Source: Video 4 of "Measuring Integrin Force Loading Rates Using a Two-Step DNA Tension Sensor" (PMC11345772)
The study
The authors build a DNA probe carrying an integrin ligand (cRGD peptide). Its hairpin opens above 4.7 pN (Cy3B donor signal turns on) and its duplex shears irreversibly above 47 pN (FRET signal turns on, donor falls). They image single probes under living NIH-3T3 mouse fibroblasts to measure integrin force dynamics.

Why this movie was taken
It maps detected shearing events for one cell (cell #2; the number is inferred from file order). Grey is reflection interference contrast microscopy (RICM) of the cell on the probe-coated glass. Red circles are software-marked positions of probes that passed through closed, opened and sheared states; the donor and FRET fluorescence used to find them is not displayed. Single panel with pixel axes; printed labels give frame number and a count, presumably of marked events. Cells were seeded about 25 min before imaging; the stated rate is 0.1 Hz (one image per 10 s). No clock or scale bar is printed.

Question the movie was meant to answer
Where, relative to the cell, and when are probe shearing events detected?

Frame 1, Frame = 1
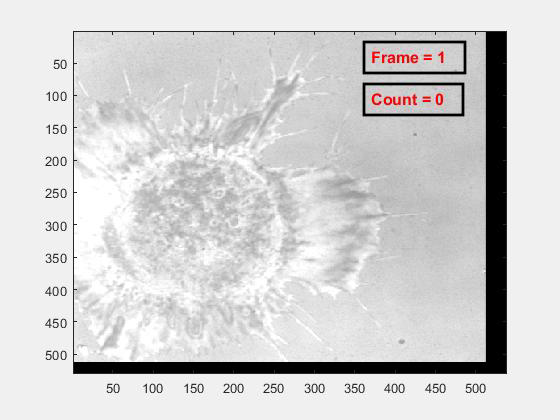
A mouse fibroblast is spreading on glass that offers it cRGD, and its integrins, probably αvβ3 and related RGD receptors, grip this ligand through DNA probes. In fibroblasts generally, actin polymerization pushes the edge outward while retrograde actin flow and myosin II pull inward. Talin and vinculin pass that pull to ligand-bound integrins, which cluster into adhesions. Here each probe reads the pull on its ligand: the hairpin opens above 4.7 pN, and the duplex shears irreversibly above 47 pN. The movie asks where and when a probe goes through both steps.

About 25 minutes after seeding, the cell is already well attached but unevenly spread. RICM contrast reflects membrane-glass separation, with close contact typically darker. A broad lamella fans out from one side of the rounded cell body, and its dark radial streaks are probably adhesions aligned with actin bundles. A narrower protrusion extends nearby, and thin fibres, either filopodia or retraction fibres, project around much of the visible margin. The mottled central zone suggests patchy, close contact beneath the cell body. The side away from the lamella runs out of the imaged field, so its outer edge cannot be followed.

The count is zero, but this does not mean the cell is relaxed: scoring needs a closed-opened-sheared sequence over time, and probes sheared before imaging would be missed.

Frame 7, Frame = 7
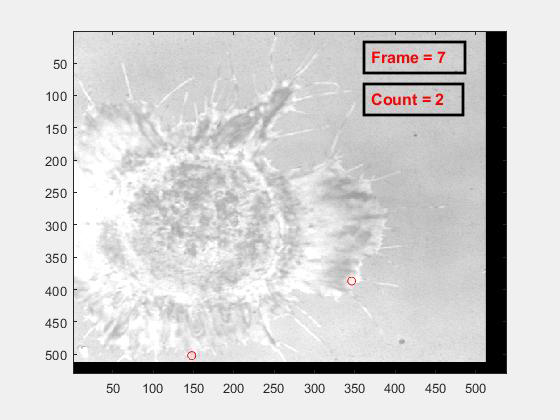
At the cell's outer margin, individual integrin-ligand bonds now carry enough pull to open and then shear a probe. The first scored event appears at frame 5 beneath the cell's lower fringe, and the second at frame 7 near the lower corner of the broad lamella. The first mark persists, so the map is cumulative. Two events cannot establish a pattern, though, and sparse probes sample only a few bonds.

A likely source of the pull is visible: behind the upper and lower margins, and in the band where lamella meets body, the dark contact texture streams inward from frame to frame. This fits retrograde actin flow dragging on the ventral membrane and its contacts, although actin is not imaged. In 3T3 fibroblasts such flow can transmit traction even without myosin contractility (PMC11090405). The outer lamella's streaks hold their places better, as adhesions gripping the glass would.

Meanwhile the margin remodels unevenly. The narrow protrusion draws its tip back, leaving long thin fibres that are probably retraction fibres still anchored to the glass. The lamella's upper shoulder advances to the base of a fibre that had stood just outside it, while its front barely moves. Neither event lies at these moving sites, so shearing need not track visible edge movement. The central zone shows no marks.

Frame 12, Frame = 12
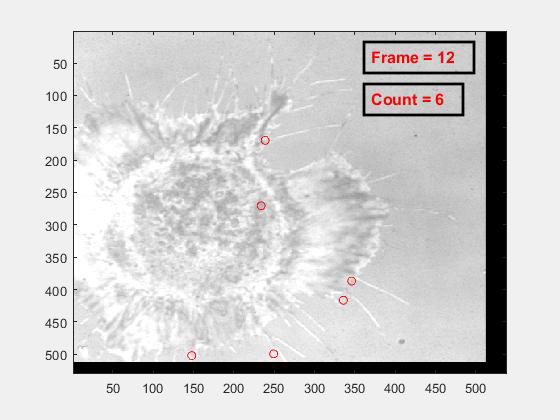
The fibroblast continues to load single integrin bonds past the shearing threshold, and scored sites rise from two to six. One appears at frame 9 among the fibres just outside the lower margin. Two follow at frame 11, beside the earlier mark at the lamella's lower corner and inside the edge of the central zone. The last, at frame 12, lies at the base of the narrow protrusion, beside a fibre.

That protrusion is shortening and its flank is narrowing as the adjacent upper margin fills out into a broader sheet. Its shear event weakens my earlier suggestion that events avoid moving edges: retraction probably pulls on bonds still anchored there, although RICM cannot show myosin activity. Paired events at the lamella corner suggest repeated loading of one adhesive region.

The central event shows that high force is not exclusively peripheral, perhaps because a small adhesion lies beneath the body. Five of six sites are still at or near the margin, too few to compare rates.

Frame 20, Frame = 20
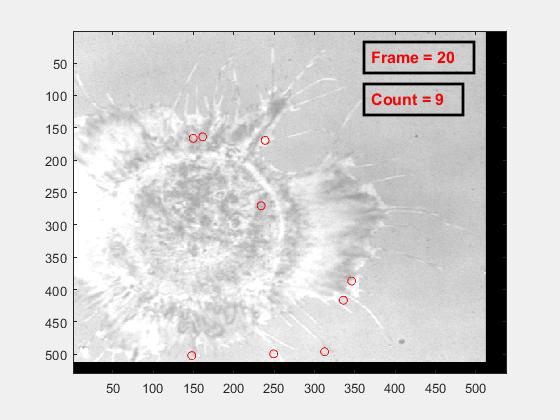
Two neighbouring bonds within the sheet along the upper margin pass the shearing threshold four frames apart, at frames 13 and 17, which suggests that one adhesive patch is loaded repeatedly, as at the lamella corner. These sites lie behind the free edge, where inward flow probably pulls on adhesions. That edge later draws back into concave arcs between anchored spikes, so the sheet's earlier filling-out was temporary.

The third event, also at frame 17, falls beyond the lower margin near the far end of a thin fibre. An anchored fibre tip could carry that pull, but a misassigned probe cannot be excluded.

The narrow protrusion's flank pulls inward, leaving its earlier mark just outside the cell. The arc between body and lamella, already present in the first frames, looks somewhat more continuous. RICM reports only membrane height there, so a contractile actin arc is a guess.

Only one of nine events is central, strengthening the peripheral bias, although probe density is unknown.

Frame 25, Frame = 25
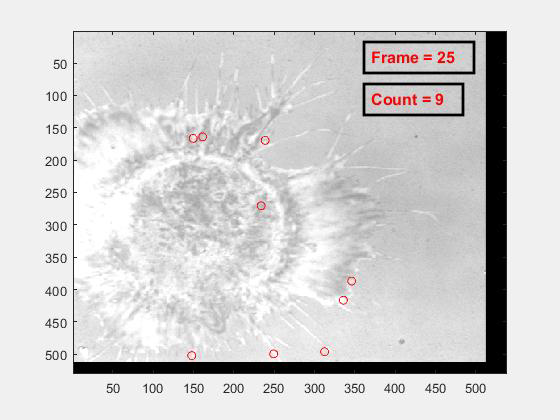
No further probe completes the closed-opened-sheared sequence in these five frames, yet the fibroblast keeps remodelling. Force has not necessarily fallen: bonds may be carrying less than the shearing threshold, releasing before shear, or loading so fast that the opened state falls between images, and a short gap among sparse probes could also be chance.

The lamella's upper shoulder draws back between thin spikes, and its front becomes more ragged as dark streaks separate. This probably reflects inward actomyosin pull against a few sites that still hold the glass. The narrow protrusion thins to a strand with fibres fanning from its tip, and the long fibre at the lamella's lower corner is no longer seen, perhaps detached or lifted out of RICM range.

The arc around the body persists and becomes more continuous across its upper side, so that pattern of membrane height is sustained. Edge retraction without a new event again shows that visible movement alone does not predict detected shearing.

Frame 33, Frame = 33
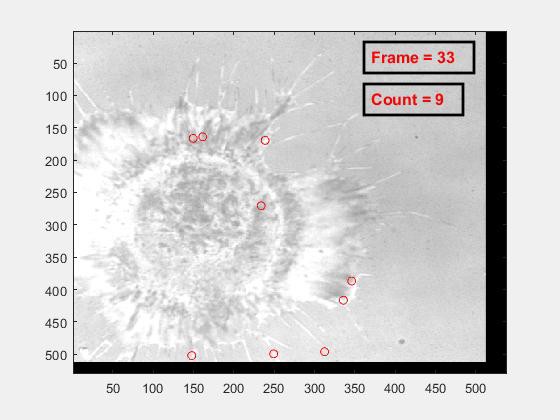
The fibroblast still completes no scored shearing sequence. The gap since frame 17 is now 16 frames, longer than the span from frame 5 to 17 that held all nine events, so my earlier appeal to chance is weaker. Bond forces may have fallen, but irreversible shearing may also have used up intact probes under established adhesions, or the dyes may have bleached; the map cannot separate these.

Meanwhile the cell begins to give up ground on its lower side. The lower margin, including the part away from the lamella, draws inward and exposes bare glass crossed by thin fibres that are probably still anchored. The first event's mark is left outside the main sheet, and the lamella's front shortens slightly. Inward-moving contact texture continues behind these edges, so the pull persists while detected shearing pauses. Marks record where force acted earlier, not where adhesions are now.

The arc around the body stays clear along its upper side, but its lamella-facing side is fainter than before.

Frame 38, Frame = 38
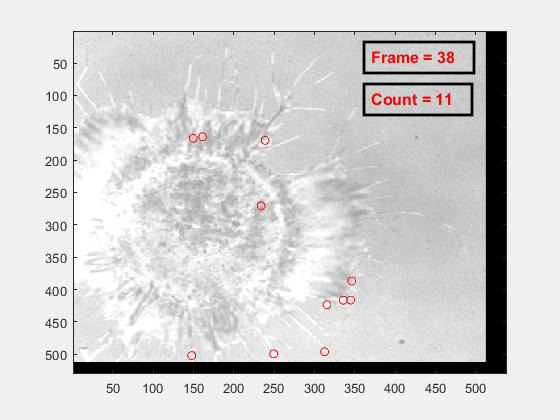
The fibroblast resumes scored shearing, and both new events fall at the lamella's lower corner, at frames 36 and 38. The first ends a gap of 19 frames since frame 17. Its end shows that some intact, readable probes remained there, so complete local probe loss or bleaching cannot explain it, though partial depletion still could.

The corner's dark, close-contact zone shrinks inward as these events appear, leaving the newest mark outside the sheet beside an older one. Retraction probably raised the load on the last bonds still holding the glass. This qualifies my earlier view that edge movement and shearing are unrelated, although two events could coincide by chance. Four of eleven sites now cluster here, suggesting a recurrently loaded region.

Elsewhere, the lamella's upper shoulder extends while thin fibres lengthen along the upper margin, and the lower margin away from the lamella keeps withdrawing from the glass.

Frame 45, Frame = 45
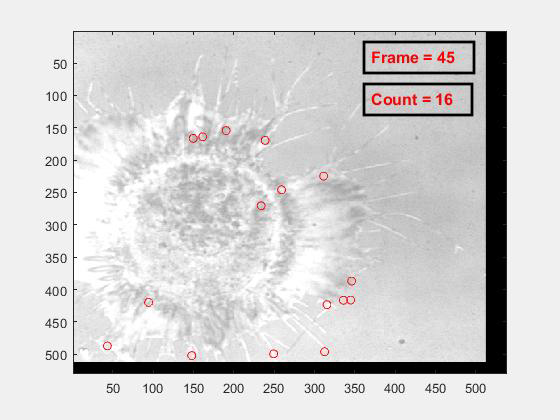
Single integrin bonds now pass the shearing threshold all around the fibroblast, with five new events in the five frames from 40 to 44. Two come at frame 40, at the lamella's upper shoulder and among radial streaks on the opposite side of the body. The upper-margin sheet follows at frame 41, then the lower margin away from the lamella, and at frame 44 the boundary between body and lamella.

This scatter makes the long gap harder to explain by probe loss or bleaching, and favours a change in loading or chance. A cell-wide rise in contractility is possible but unproven. Most sites fit adhesions behind the edge. The event just outside the ring is consistent with an actomyosin arc there, but does not show one.

Part of the upper sheet bulges outward and the shoulder develops a darker, closer-contact front, so shearing also accompanies protrusion, not only retraction. Only two of sixteen marks lie near or under the body.

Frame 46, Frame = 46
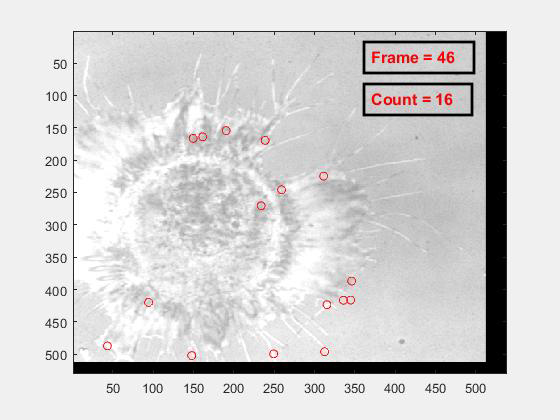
The fibroblast holds its margin nearly still for one step, and no additional probe completes the scored sequence. Its thin fibres change in appearance: some around the lamella's shoulder and along the upper margin look longer or clearer than in the previous frame, while others look shorter. None reaches clearly beyond where the same fibres stood two or three frames earlier, so this is more likely flexing, or settling toward and away from the glass within RICM range, than a wave of filopodial growth.

Such loosely held fibres could start new adhesions where their integrins bind cRGD, but no tip here gains a mark. One interval and sparse probes make that weak evidence. The count stays at sixteen, too brief a pause to show that the recent burst has ended.

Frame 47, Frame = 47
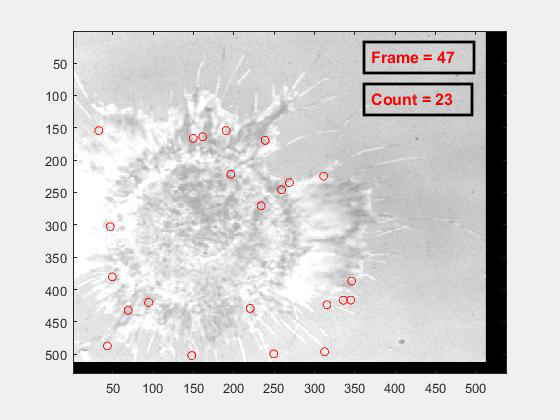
The fibroblast has loaded many more bonds past the shearing threshold: seven sites appear at once, raising the count from sixteen to twenty-three. Its shape also changes more than in any earlier single step. The narrow protrusion thickens into a dark, close-contact stalk reaching outward, the upper margin becomes a jagged edge, the lamella reorganizes into coarser streaks, and the ring around the body blurs on its lamella-facing side while its upper side persists. Earlier in the movie this much change took about a dozen frames, so acquisition was probably interrupted here. The seven events may then have accumulated over unseen time, when the earlier pace would have given about five, and cannot be read as a synchronized contraction.

Three new sites lie among the streaks on the side away from the lamella, and one in the far upper sheet. Others fall behind the lower margin, beside the earlier mark between body and lamella, and at the body's upper rim. Loading there probably reflects actomyosin pull behind the edge, and still spares most of the mottled centre. The lamella's lower corner gains none.

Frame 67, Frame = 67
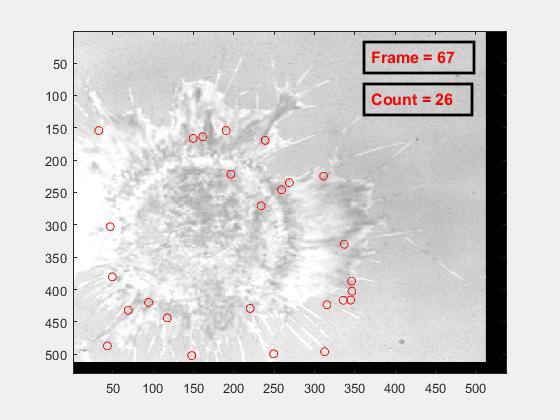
The fibroblast goes on shearing bonds, with three new events in 20 frames. Two come by frame 50, one among the streaks behind the lamella's front and one inside the lower margin away from the lamella. The third, at frame 60, brings the lamella's lower-corner cluster to five of twenty-six. It falls just beyond the withdrawn corner, along a thin bright strand, so a remnant of the corner may still have carried load.

Events are sparser per frame than before the break, but this need not mean less shearing. The contact texture still streams inward behind the edges, and since the break it moves only about a third as far per frame, in every part of the cell at once. Empty glass also changes more slowly per frame. The interval between images was therefore probably shortened about threefold, although a true slowing during the unseen time cannot be ruled out.

The upper margin's central lobe advances gradually, probably by actin polymerization, yet gains no mark. Beside it, toward the far upper sheet, the edge draws into concave arcs between spikes that probably still hold the glass. The lower margin away from the lamella withdraws a little further. No new mark falls beneath the mottled centre.

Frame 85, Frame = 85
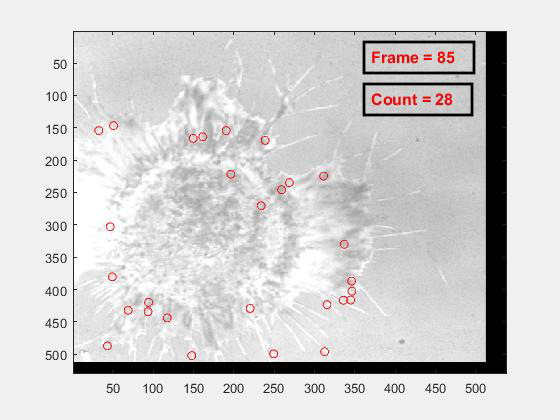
The fibroblast keeps shearing bonds here and there, with two new events in 18 frames, and both fall beside older marks. One, at frame 68, lies inside the lower margin away from the lamella; the other, at frame 83, lies near the edge of the far upper sheet. Such neighbours suggest that a few adhesive regions are loaded repeatedly. They also show that readable probes remain near earlier shearing sites, so any depletion there is incomplete.

The far upper sheet had drawn into a smoother concave edge between thin spikes before its new event, so actomyosin tension at this retracting margin probably loaded the bond. Retraction alone is not enough, however: the narrow protrusion's dark stalk thins to a strand without gaining a mark, perhaps because its bonds released below the threshold. The upper lobe advances until about frame 76, then mostly holds its reach, also without a mark. The mottled centre remains spared.

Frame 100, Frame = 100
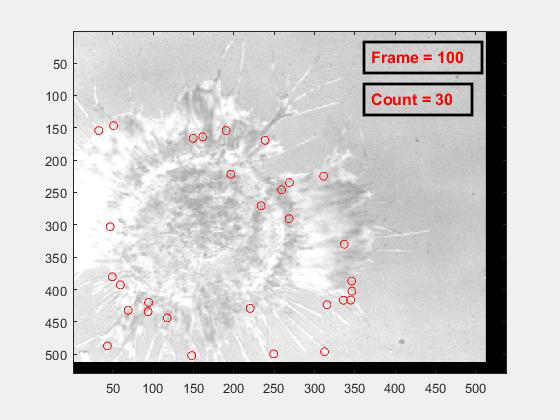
The fibroblast shears two more scored bonds in 15 frames. The first, at frame 94, joins an older mark on the side away from the lamella, where the margin is drawing back among thin fibres, so retraction may have loaded some of the last bonds there. The second, at frame 98, lies in the dark, streaked band just outside the ring, where body meets lamella. This band now has several marks nearby, which suggests that the lamella's base is a recurrently loaded region. Contact texture streams inward through it toward the body, as flowing actin pulling on adhesions would produce, but RICM cannot show the actin.

The lamella's upper shoulder grows ragged outward projections, and the narrow protrusion's strand thickens again while the sheet at its base spreads. Neither gains a new mark, so renewed protrusion and contact do not by themselves bring detected shearing. The ring is clear above the body but blurred and broad facing the lamella.

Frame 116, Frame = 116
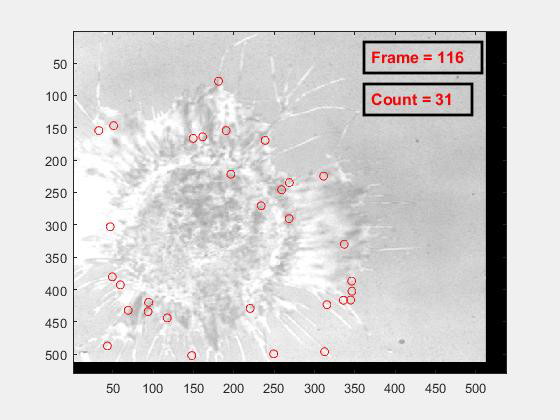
The fibroblast shears one more scored bond in 16 frames, at frame 101, at the tip of a spike on the upper margin's central lobe. The lobe had already begun to draw back on its flank nearest the far upper sheet, and that withdrawal then spreads to the middle, leaving the mark at or just beyond the front. Actomyosin tension on the last distal adhesions probably sheared the probe as protrusion gave way to retraction, although one event cannot prove it. The lobe's other flank, toward the narrow protrusion, keeps advancing, so the lobe shifts sideways rather than simply collapsing.

The narrow protrusion's strand thins to fine fibres and the sheet at its base recedes, reversing its recent thickening, while the lamella's upper shoulder loses its ragged projections. Neither gains a mark. The lower margin away from the lamella withdraws further, and its older marks come to lie among thin fibres at or beyond the edge, without new events.

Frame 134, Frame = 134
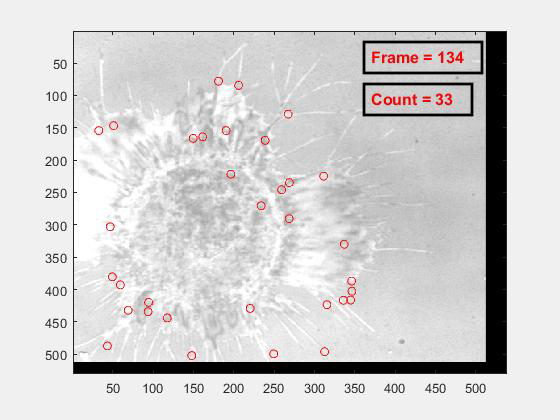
The fibroblast's distal attachments are loaded past the shearing threshold again, with events at frames 126 and 128 after 25 frames without one. The first lies at the upper lobe's outer edge, near the base of a thin fibre and the mark left at its earlier tip, so this front is a recurrently loaded region. The second lies outside the main sheet, where the narrow protrusion's remaining fibres converge. My suggestion that bonds there release below threshold is therefore weakened: even a thinned remnant can apparently transmit high force, probably because its anchored fibres carry tension toward the body.

The lobe's flank fills out modestly, while longer fibres, probably filopodia, reach from the lamella's shoulder and front. The ring's lamella-facing side regains a continuous boundary with a dark band outside it, consistent with a reassembling actomyosin arc. The lower margin away from the lamella continues to draw in, stranding older marks over bare glass among fibres. The mottled centre gains no mark.

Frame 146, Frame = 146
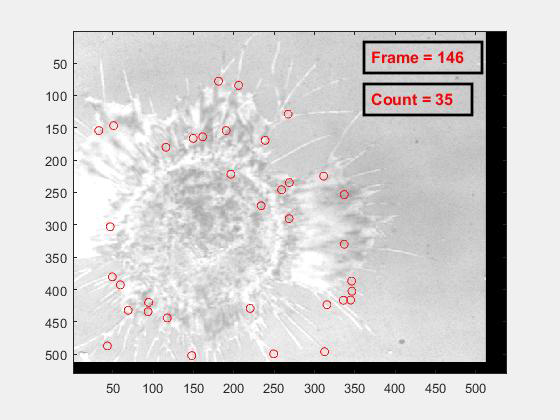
The fibroblast loads two more bonds past the shearing threshold, this time well behind its free edges. The first, at frame 140, lies among radial streaks outside the ring, where the upper sheet meets the far upper sheet. The second, at frame 141, falls in a dark, streaked part of the lamella's upper front. Both places suit adhesions aligned with actin bundles, where inward flow and myosin probably pull through talin, but neither protein is imaged.

Meanwhile the far upper sheet pushes its margin outward beyond its two older marks, filling much of its former concavity, probably by actin polymerization. Its new leading edge gains no mark, perhaps because young contacts there bear less load or because probes are sparse. The upper lobe's flank beside the narrow protrusion withdraws past an early mark, also without a new event. The ring persists and the mottled centre stays spared.

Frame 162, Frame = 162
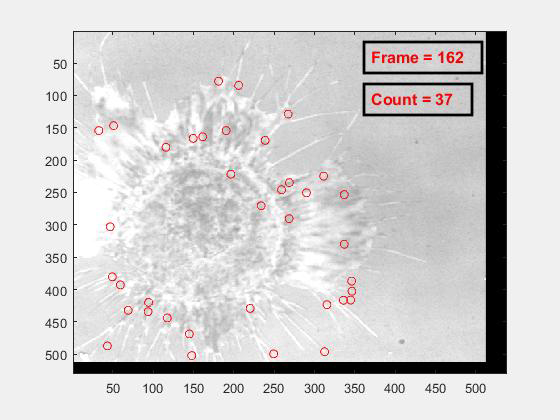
The fibroblast loads two more bonds past the shearing threshold, then goes twelve frames without another. The first event, at frame 148, lies at the lower margin, inward of an older mark among the fibres and on the flank of a dark, close-contact lobe that lengthens outward over the interval. Adhesions forming there could bear high load as actin pushes the edge forward, though one event cannot link the two. The second, at frame 150, falls among radial streaks in the lamella's upper base, near several earlier marks, which supports this band as a recurrently loaded region.

The far upper sheet keeps advancing, and the lamella's upper shoulder extends a little, both without new marks, so protrusion still does not predict detected shearing. On the side away from the lamella the lower margin instead continues to withdraw. The ring's upper and lamella-facing sides persist around a spared centre.

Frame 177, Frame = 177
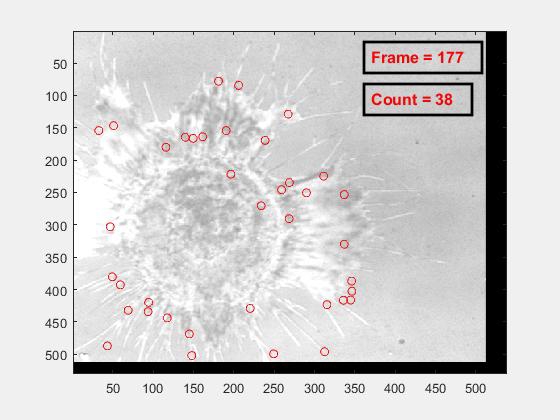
The fibroblast again loads the adhesive patch in its upper sheet past the shearing threshold, at frame 174, after 24 frames without a scored event. The new mark falls right beside the pair from frames 13 and 17. High loading thus recurs here more than 150 frames later, and an intact, readable probe remained, so local depletion is incomplete. The streaks in the lobe just beyond darken over the interval, consistent with closer contact and perhaps with adhesions strengthening under actomyosin pull.

At the lamella's upper edge, a dark streak sharpens between older marks at its base and shoulder, probably a close-contact adhesion or actin-bundle-supported edge under tension. It gains no mark. The far upper sheet's outer tip narrows, reversing part of its advance, while fine fibres extend from the lamella's front, also without new marks. The ring persists around a spared centre.

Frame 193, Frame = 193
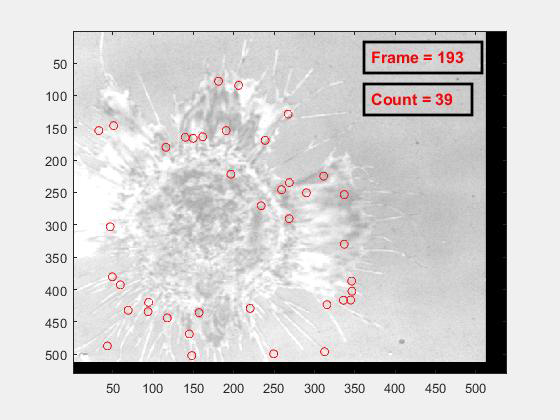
The fibroblast shears one more scored bond in 16 frames, and this one lies where the lower lobe joins the cell body. The event comes at frame 187, inward of the mark made at the lobe's flank at frame 148. The lobe keeps its dark, close-contact patches and barely changes its reach, so high load here needs no visible edge movement. Adhesions at its base probably feel inward actomyosin pull, as suggested for the lamella's base.

The lamella's upper shoulder pushes out a ragged, spiked front beyond its mark, probably by actin polymerization, while the dark streak beneath it stays as dark as before. A close-contact edge lasting this long fits a stable adhesion or bundle-supported border, yet it gains no mark, so persistent contact does not by itself bring detected shearing. The ring's lamella-facing side grows patchier. Most of the mottled centre stays spared.

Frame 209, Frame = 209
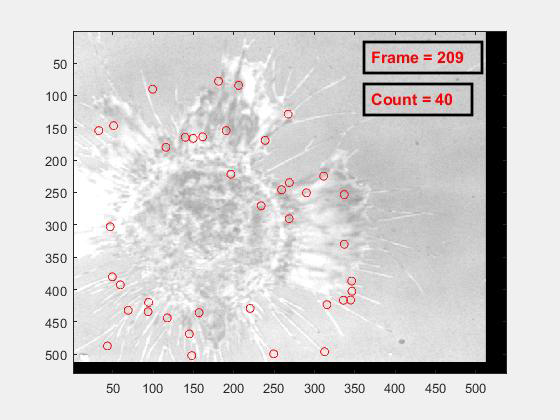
The fibroblast shears one more scored bond, at frame 195, and this one lies outside its main sheets, in the gap between the upper lobe and the far upper sheet. The mark sits close beside a thin fibre that spans the gap and had reached past the site two frames earlier, so the anchored fibre probably carried the load, as suggested for the narrow protrusion's remnants; a misassigned probe remains possible. None follows in the last fourteen frames.

The upper lobe then advances steadily past its two distal marks, and its flank toward the narrow protrusion spreads with a ruffled edge, probably by actin polymerization. It gains no mark, so the earlier shearing at this front did not stop later protrusion there. The far upper sheet's tip meanwhile draws back. Inward-moving contact texture continues behind the edges at the same distance per frame as earlier in this segment, so the pull that could load bonds has not visibly faded. Protrusion and retraction proceed side by side around a ring and centre that gain no new mark.

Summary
The fibroblast grips cRGD through integrins. Contact texture streams inward behind its margins throughout, as retrograde actin flow would produce. That flow, with or without myosin II, probably loads the bonds through talin, although none of these proteins is imaged. A mark means that a probe's hairpin opened (above 4.7 pN) and its duplex then sheared (above 47 pN).

The cell began already attached, with a lamella, a narrow protrusion and many thin fibres. Nine events came between frames 5 and 17, then none until frame 36. Shearing resumed at the lamella's lower corner and spread around the cell, reaching sixteen by frame 44. Seven more marks appeared at frame 47 with an abrupt change in shape, so an acquisition break is likely. Seventeen followed, ending at frame 195.

Meanwhile the cell kept remodelling. Its upper lobe advanced, drew back on one flank and in its middle while the other flank advanced, and pushed out again by frame 209. The narrow protrusion dwindled to fibres. The lower margin, above all away from the lamella, withdrew and left bare glass crossed by fibres. The far side lies outside the field, so net migration cannot be judged.

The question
Detected shearing lies mostly toward the cell's periphery: in the lamella, the upper sheets, the lower margin and the base of the lamella, with some marks on or beyond thin fibres. Very few lie under the body (one from frame 11, another at its upper rim from frame 47), and most of the mottled centre stays unmarked. Frames 33, 67, 134 and 209 show the pattern. Marks are cumulative, and several now lie on glass the cell has left.

The movie answers "when" only partly. Marks are about three times sparser per frame after the break, but inward movement per frame drops about threefold at the same point, and empty glass also changes more slowly per frame. A shorter image interval is the simplest reading, so shearing probably continued at a similar pace rather than slowing, though with a real gap between frames 17 and 36. Seconds cannot be read safely across the break. In other cells, single-bond loading runs at about 0.5–4 pN/s (PMC10977658), so the fastest openings and shearings could fall between images and go unscored. Unknown probe density, bleaching and probe loss also prevent true rates being read, and this is one cell.

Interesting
1. Shearing recurs locally. The lamella's lower corner gained five marks by frame 60, two of them on or beyond its withdrawing edge, and the upper-sheet patch sheared again at frame 174, over 150 frames after its first pair. Long-lived adhesive regions may be repeatedly loaded. Confidence is moderate; uneven probe density could mimic this. Image paxillin or vinculin with all probes mapped, and compare with randomized positions.

2. Some marks lie on or beside thin fibres outside the sheets, at the narrow protrusion's remnants (frame 128) and between the upper lobes (frame 195). Filopodia or retraction fibres may carry high single-bond force. Confidence is low to moderate, because probes could be misassigned. Label membrane and actin or myosin X, and test nonadhesive or ligand-free probes.

3. Contact texture flows inward into a ring around the body, and marks gather just outside the ring's lamella-facing side, which blurs after the break and sharpens again after about frame 120. An actomyosin arc drawing in flowing actin could pull on adhesions there. Confidence is low, since RICM reports membrane height. Image actin and myosin II, then inhibit myosin with a blebbistatin derivative and see whether ring, flow and shearing fall together.

